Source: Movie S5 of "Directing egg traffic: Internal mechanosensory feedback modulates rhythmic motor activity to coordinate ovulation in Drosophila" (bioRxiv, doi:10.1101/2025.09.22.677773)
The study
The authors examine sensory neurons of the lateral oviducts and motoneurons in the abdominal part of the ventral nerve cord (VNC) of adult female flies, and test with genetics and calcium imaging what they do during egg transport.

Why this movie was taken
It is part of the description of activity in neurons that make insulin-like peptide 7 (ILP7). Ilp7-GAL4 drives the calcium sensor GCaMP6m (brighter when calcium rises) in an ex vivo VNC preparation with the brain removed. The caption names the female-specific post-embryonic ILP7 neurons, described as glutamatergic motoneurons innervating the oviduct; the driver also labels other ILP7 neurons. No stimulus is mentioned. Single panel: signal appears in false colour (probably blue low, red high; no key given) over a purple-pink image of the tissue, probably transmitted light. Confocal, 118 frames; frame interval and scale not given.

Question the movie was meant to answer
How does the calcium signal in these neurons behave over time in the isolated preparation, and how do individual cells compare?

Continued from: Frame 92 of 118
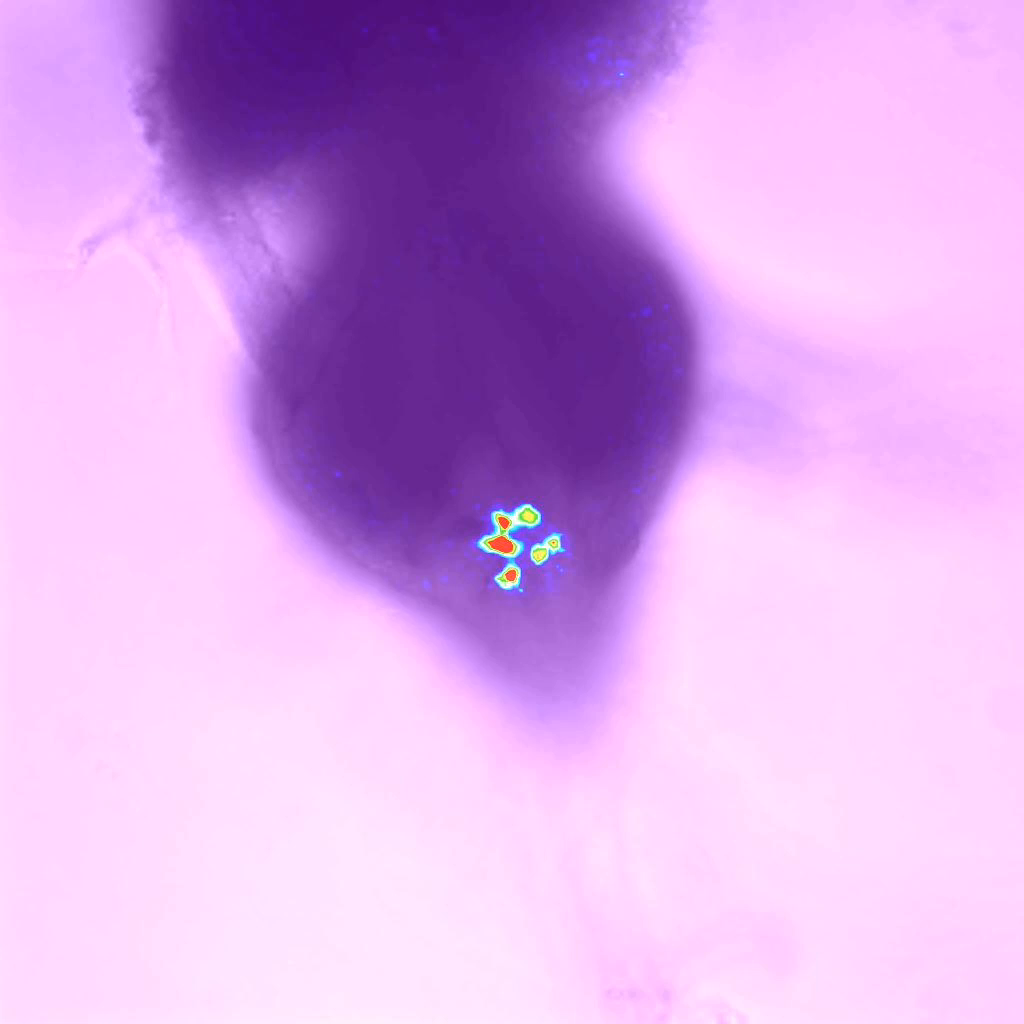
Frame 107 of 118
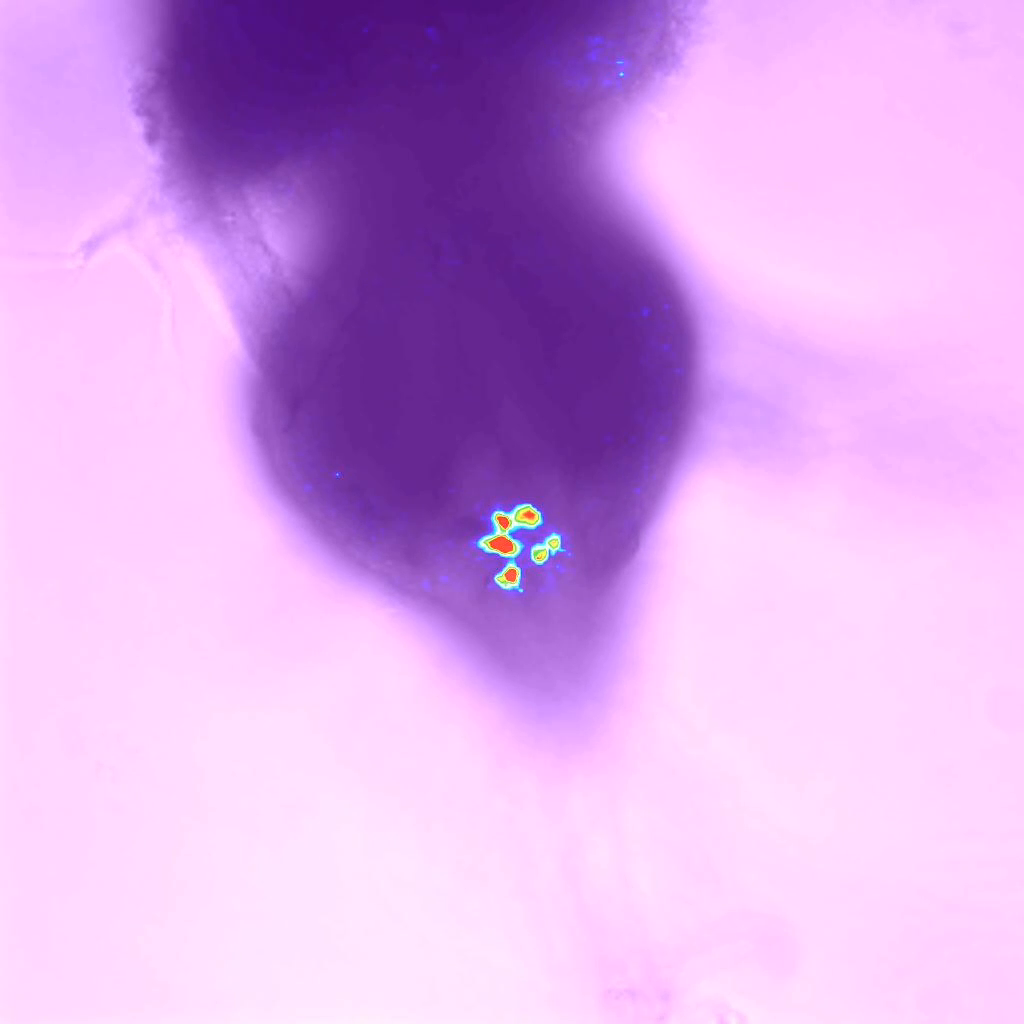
The most anterior cell completes its fourth pause and starts another bout, confirming the fall suspected at frame 92. Its calcium drops through 95 and 97 to barely above the tissue at frames 100–101, turns up at 102, then climbs steeply to put its centre back near the top of the scale by 105.

This recovery comes about 36 frames after the last, against 26–27 for the two before, so recoveries are not tightly timed either. The late end of the bout delayed the next start, while the time from fall to recovery stayed similar (roughly 11–14 frames in all four pauses). An independent fixed clock fits less well; more likely each bout triggers its own pause, through a slow outward current or feedback inhibition that must wear off before firing resumes.

The smallest cell reaches its highest sustained level so far at 94–98 and eases by 102–103, a third partial match hinting at opposed inputs. This rise followed the start of the anterior cell's fall rather than leading it, so the order is not fixed. The three strong cells again show no pause.

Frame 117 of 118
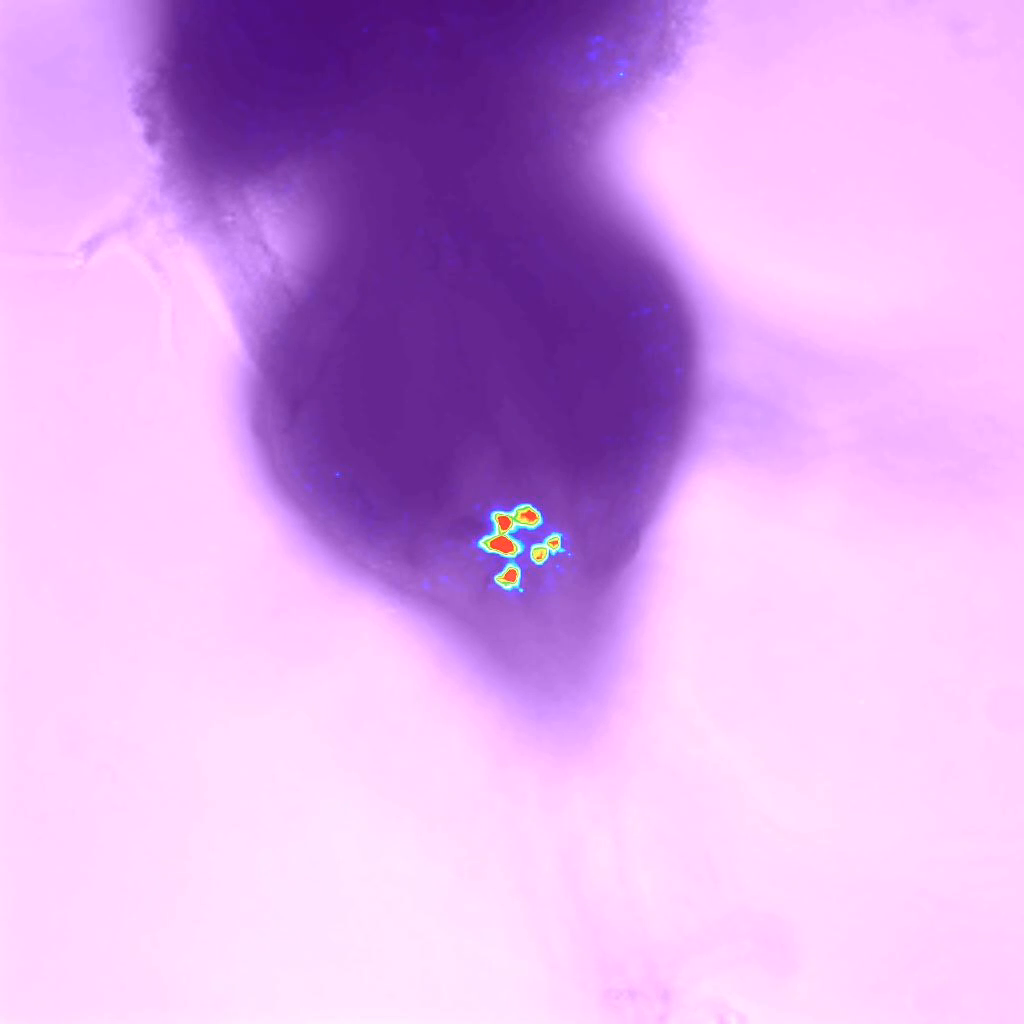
The most anterior cell stays in its active phase, holding its centre near the top of the scale from frame 107 to 117 with only small sags. This plateau has lasted about 12 frames since recovery, and the earlier complete ones lasted about 16, 13 and 22 before calcium fell, so the absence of a fifth pause is expected if a bout ends when slow inhibition or an outward current has built up enough. The recording stops too early to test that.

Its touching neighbour gains calcium while the anterior cell is steadily active, its high-signal area growing by about half to a maximum at frame 116. The most posterior cell has also returned to the level of its earlier slow gain. Some of the steadier cells therefore drift up over tens of frames without switching off.

The smallest cell flickers, then reaches a stronger centre at frames 116–117, with its neighbour slightly higher too. The tissue shows no gain in sharpness then, so shared input is possible, but the anterior cell is active, so this rise adds no support for opposed input. Over the recording, one ILP7-GAL4 cell thus shows repeated, loosely timed bouts without the brain. Its neighbours show no matching cycle: saturation could hide modulation of their centres, but hardly pauses this deep.

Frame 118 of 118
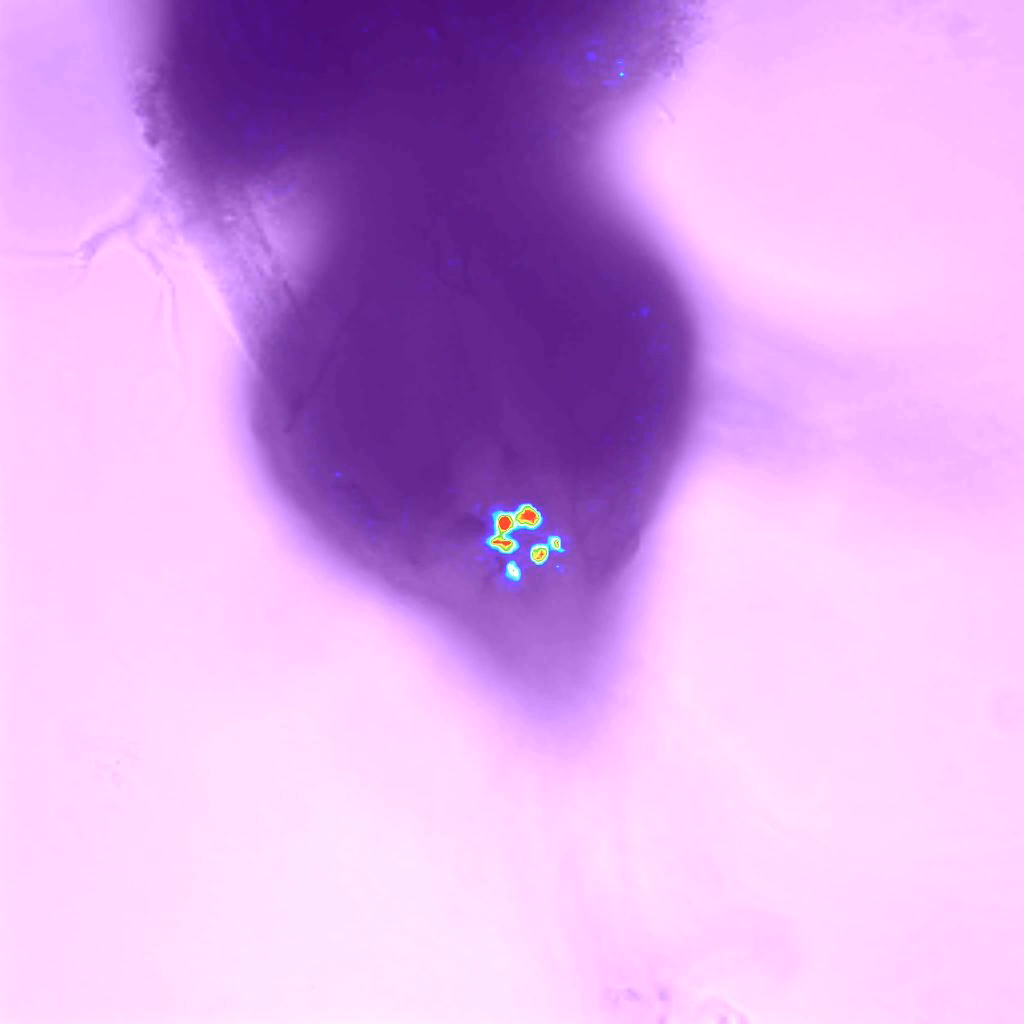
The most posterior cell appears to lose most of its calcium signal in a single frame, but the tissue has probably shifted in depth rather than the cell falling silent. The cell also changes outline and position slightly, the large strong cell in front of it loses much of its posterior part, and the smallest cell dims. Meanwhile fine, trachea-like branches along the cord sharpen in the same frame, which calcium could not cause. By contrast, each pause of the most anterior cell developed over several frames without matching changes around it, so those bouts still stand as cell activity.

The most anterior cell keeps its high centre, so its fifth pause remains unseen. A real drop in the posterior cell cannot be excluded, since the interval is unknown and no later frame shows recovery. This final step therefore gives no good evidence for shared inhibition, and the recording still shows one clearly cycling ILP7-GAL4 cell among neighbours without a matching rhythm.

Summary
The isolated abdominal nerve cord, without the brain, keeps at least one ILP7-GAL4 neuron cycling between high and low calcium. In the most anterior of about six cell bodies, GCaMP6m falls from the start of the movie and is lowest near frames 12, 39, 65 and 101. It returns to a high level near frames 16, 43, 69 and 105, then stays high to the end. Each return takes about three frames and each fall about twice as long, with a slow tail. The cell probably fires in bouts: it switches on abruptly, calcium enters during firing and is cleared during pauses. Descending commands are gone, so the drive probably comes from the cord's circuits or the cell's own currents. If this cell is an oviduct motoneuron, it could deliver glutamate in bouts, but neither release nor muscle was imaged. None of the other cells pauses with it. The most posterior cell and the touching neighbour drift slowly, the smallest cell fluctuates, and the smallest cell's neighbour gives one brief transient at frames 81–85. In frame 118 several cells change as fine surface branches sharpen, probably a depth shift rather than shared silencing.

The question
The movie answers this partly. It shows clearly that calcium can cycle spontaneously in a single cell: the most anterior cell is high at frames 1, 32 and 107 and barely above tissue at frames 65 and 101, with four pauses in all. Recoveries are 26–36 frames apart, so the cycle is recurrent but loosely timed. The comparison shows no cluster-wide synchrony. The strong cells' centres may be saturated, so smaller modulation could be hidden, but their dimmer rims keep their size in every pause, so pauses as deep as the anterior cell's are unlikely. Cell identity, period in seconds and firing rate remain unknown, and this is one preparation.

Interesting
1. The most anterior cell takes similar times from fall to recovery (roughly 11–14 frames), while its complete active phases vary more (13–22). Each bout may trigger its own pause through an outward current or feedback inhibition. In the paper's companion movie of dissociated ILP7 neurons, individual cells also rise and fall slowly and independently, which favours a cell-intrinsic mechanism, though it does not show that this cell uses one. Confidence is moderate, with only four pauses. Patch recording, then synaptic blockade in the intact cord, would separate intrinsic from circuit mechanisms and show whether spikes or internal calcium stores carry the signal.

2. One cell cycles while its touching neighbour does not; the neighbour even brightens somewhat during the second pause. The cells may differ in type (motoneuron or ILP7 interneuron), input or state. I am fairly sure of the difference, but its cause is unknown. Unsaturated imaging with glutamatergic and female-specific markers, or backfilling from the oviduct, would identify the cycling cell.

3. The smallest cell is raised around three of the anterior cell's four pauses (near frames 30–41, 49–66 and 92–102) and eases as that cell recovers. Opposed or delayed inputs could do this, but confidence is low: the first pause had no such rise, the third rise followed the fall rather than leading it, and it also brightened at 79–82 and 116–117 while the anterior cell was active. Cross-correlating longer volumetric recordings, then silencing one cell, would test it.

